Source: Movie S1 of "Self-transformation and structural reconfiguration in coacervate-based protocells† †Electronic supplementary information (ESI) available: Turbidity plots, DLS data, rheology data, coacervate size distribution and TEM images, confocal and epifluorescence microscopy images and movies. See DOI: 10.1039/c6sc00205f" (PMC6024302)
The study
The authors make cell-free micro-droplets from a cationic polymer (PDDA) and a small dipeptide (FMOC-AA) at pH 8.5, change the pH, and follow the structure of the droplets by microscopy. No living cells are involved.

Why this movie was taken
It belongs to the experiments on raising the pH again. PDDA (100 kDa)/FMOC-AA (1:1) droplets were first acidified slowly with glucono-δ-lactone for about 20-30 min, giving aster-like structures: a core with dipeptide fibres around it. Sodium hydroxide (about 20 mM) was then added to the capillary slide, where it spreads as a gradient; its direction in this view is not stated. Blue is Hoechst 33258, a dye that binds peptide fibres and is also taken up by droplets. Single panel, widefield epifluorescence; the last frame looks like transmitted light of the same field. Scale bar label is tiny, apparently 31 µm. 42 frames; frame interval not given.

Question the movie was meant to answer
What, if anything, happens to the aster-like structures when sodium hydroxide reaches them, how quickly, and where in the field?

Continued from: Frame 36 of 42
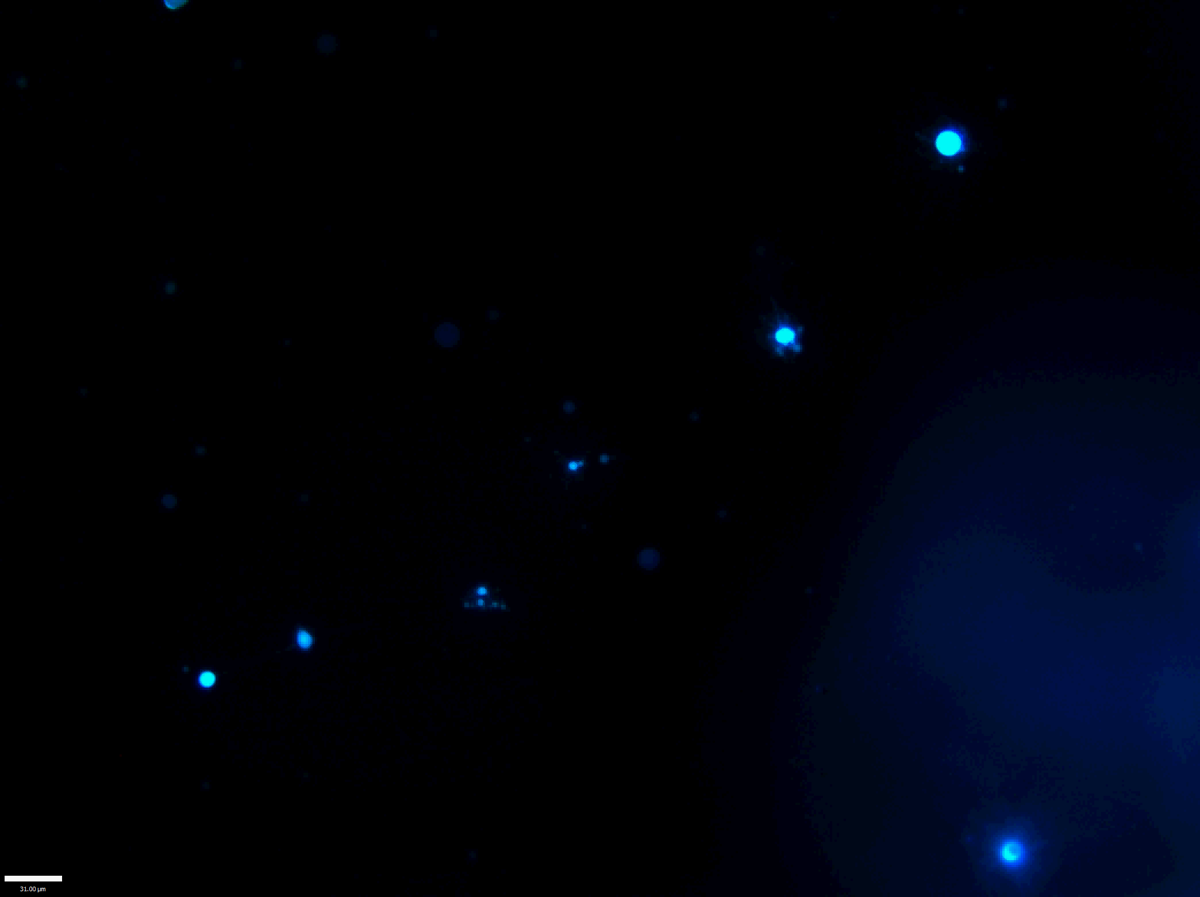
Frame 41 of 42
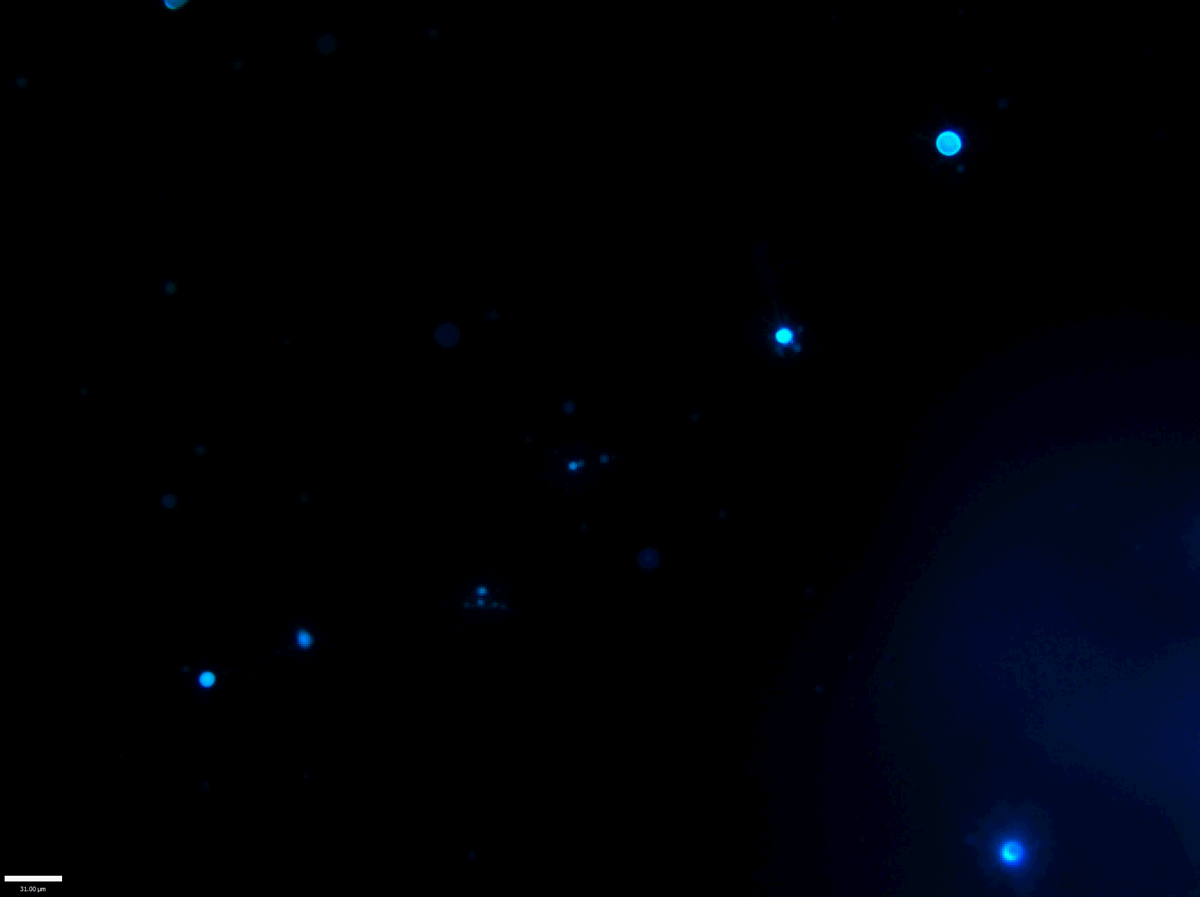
The upper-right body has lost nearly all its fibres, and its bright rim, hidden while the signal sat on a flat part of the display scale, becomes visible again around a disc about 14 µm wide. A uniformly stained sphere should look brightest in the middle, so Hoechst may be enriched at the surface. This could be a skin of remaining dipeptide assemblies around a more liquid or dye-poor interior, although a strongly refracting droplet can also redirect its own light toward its edge. As a rim was present through much of the movie, it is not a new structure.

Elsewhere the change is slow, and uneven in a telling way. The small left-hand bodies, which lost their fibres first, now fade no faster than the droplets that never had fibres and have reached about the same brightness, as expected if their conversion is over. The separate spots in the chain still lose dye two to several times faster than that and do not fuse, so material is probably still leaving or dissolving there. The largest body is a smooth oval with fading beads, and traces of its strand and of the one between the lower-left cores survive. The lower-right aster keeps its uneven core and a lobed fringe more than 40 µm across while haze retreats toward it, so conversion is still incomplete there, consistent with later hydroxide arrival.

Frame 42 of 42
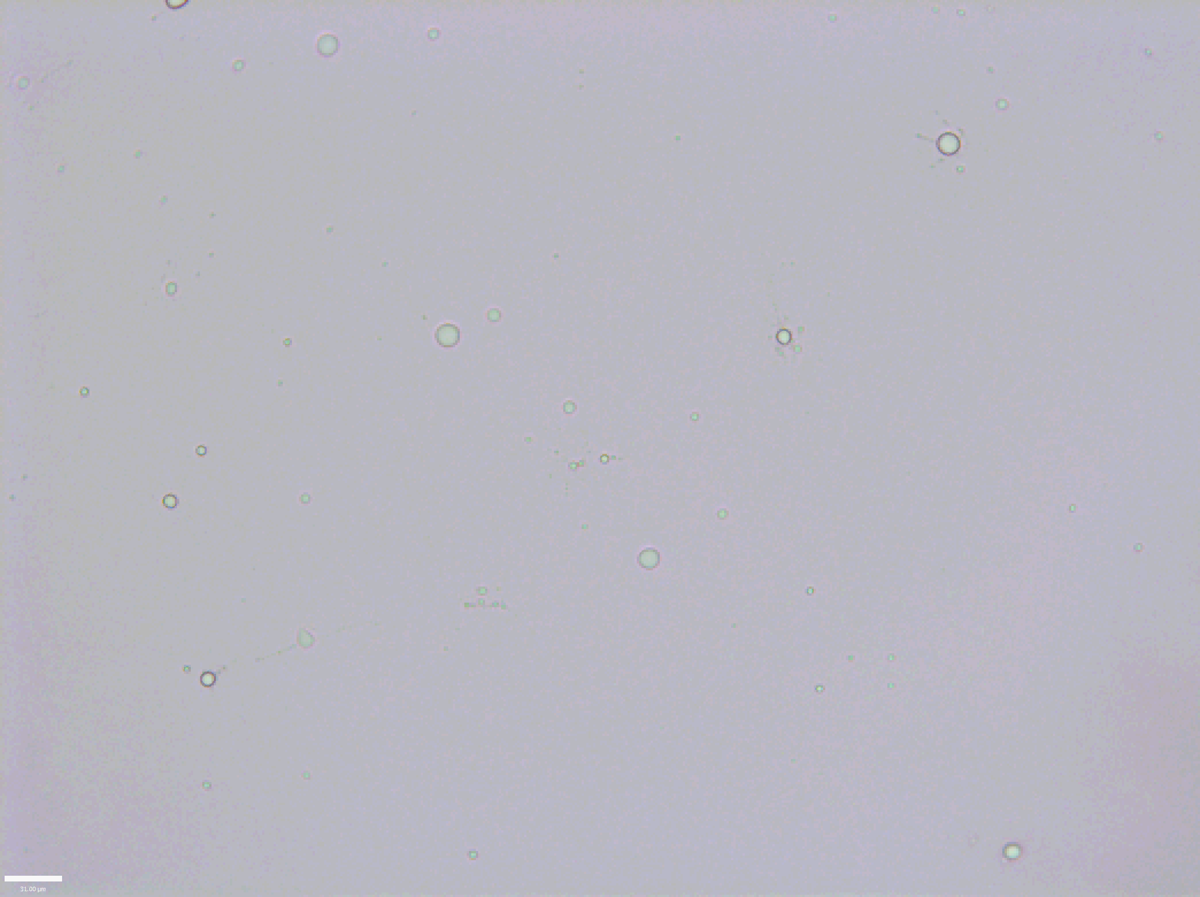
The system ends as a population of mostly smooth, round bodies, which supports the aster-to-droplet conversion. The last frame switches to transmitted light, so contrast now comes from refraction rather than Hoechst, and the change itself is not an event. The small left-hand bodies that faded most are intact, with clean outlines. They had faded to the brightness of the droplets that never had fibres, so they probably lost the dye-binding assemblies inside them without dissolving.

Conversion is not quite complete. Short fibre stubs still surround the upper-right body, a thin, broken strand still runs between the lower-left bodies, and the row of small bodies in the chain remains unfused. The lower-right body looks round with little fringe here, but its dyed fringe was still present one frame earlier, so fine fibres can be too weakly refracting to show.

The upper-right, leftmost and largest bodies have much darker outlines than the droplets that never formed fibres, even though some of those are as wide. The former asters may have stayed denser, or may sit taller on the glass or at a different focus, and the pale oval body in the lower-left pair does not fit the pattern. No matching structure underlies the haze, so haze retreat is weak evidence for hydroxide's direction. Round shapes suggest re-formed coacervate, but liquidity remains inferred.

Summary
The protocells are held together by charge pairing between PDDA and deprotonated FMOC-AA. Acid weakens this pairing and favours dipeptide fibres; hydroxide should recharge FMOC-AA and dissolve them. In frame 1, asters with very bright Hoechst-stained cores and fibrous fringes sit among fibre-free droplets. The thinnest strands, between two small left-hand bodies, are nearly gone by frame 7, and by frame 12 the lower-left asters retain short stubs and a narrow bridge. Between frames 7 and 27 the largest body moves about 15 µm and then brightens as its blurred disc narrows, so it most probably drifts into focus and reveals a fibrous aster rather than losing a shell. The angular chain aster resolves into beads along a straight bundle by frame 24. By frame 36 most bodies are compact, while the lower-right aster keeps a fringe to frame 41. Transmitted light in frame 42 shows mostly round bodies, with a strand, fibre stubs and an unfused row remaining. Re-formed coacervate is probable, though cores that were already liquid may simply have been uncovered. Times are frame numbers because the interval is unknown.

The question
The movie answers this partly. The asters lose their fibres and most end as rounded bodies. Bleaching does not explain it: from frame 15 to 41 three small formerly fibrous bodies on the left lose about 3.5-4.4-fold of their signal, against 1.3-1.5-fold in fibre-free droplets, and end at about the same brightness as those droplets. Faster bleaching of dye on fibres remains a weaker alternative. The change is gradual and spans nearly the whole movie, but no rate in seconds can be given. Fibres go first on the left (frames 1-7), then along the chain, then at the upper right (frames 24-36), and least at the lower right. This suggests hydroxide entering from the upper left, although aster size and bundling could also set the order, and the central aster's fringe shrinks on all sides. Liquidity is not shown, since no fusion is seen. Without a pH signal or an untreated control, hydroxide as the cause remains an inference.

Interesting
1. Bundled bridges outlast free fibres, and a strand between the lower-left bodies survives to frame 42. Tighter packing may shield dipeptides from hydroxide. The persistence is clear, the cause moderately likely. Imaging single fibres and bundles under uniform, known pH would separate packing from local exposure.

2. Some bodies move while fibres dissolve: the largest shifts about 15 µm, a spot beside the central aster slides about 11 µm toward its core, and the beads at the angular aster form along a straight bundle and draw inward before stopping at about frame 26-30 without fusing. Fibres probably carry tension and release or pull bodies as they dissolve; another movie of the paper, whose conditions are not labelled, shows larger pulls and strands breaking into beads. The movement is clear, tension moderately likely, and what later holds the beads unknown. Cutting single strands with a laser, and photobleaching recovery of labelled PDDA and dipeptide on coated and uncoated glass, would test this.

3. The upper-right body shows a Hoechst-bright rim or crescent from about frames 7-12 to frame 41, hidden for a while by the display scale. It may be a skin of remaining assemblies or a dye-poor interior. The rim is clear, the cause of low confidence, because this body refracts strongly. Unsaturated confocal sections with separately labelled PDDA, plus a second fibre dye, would locate each component.

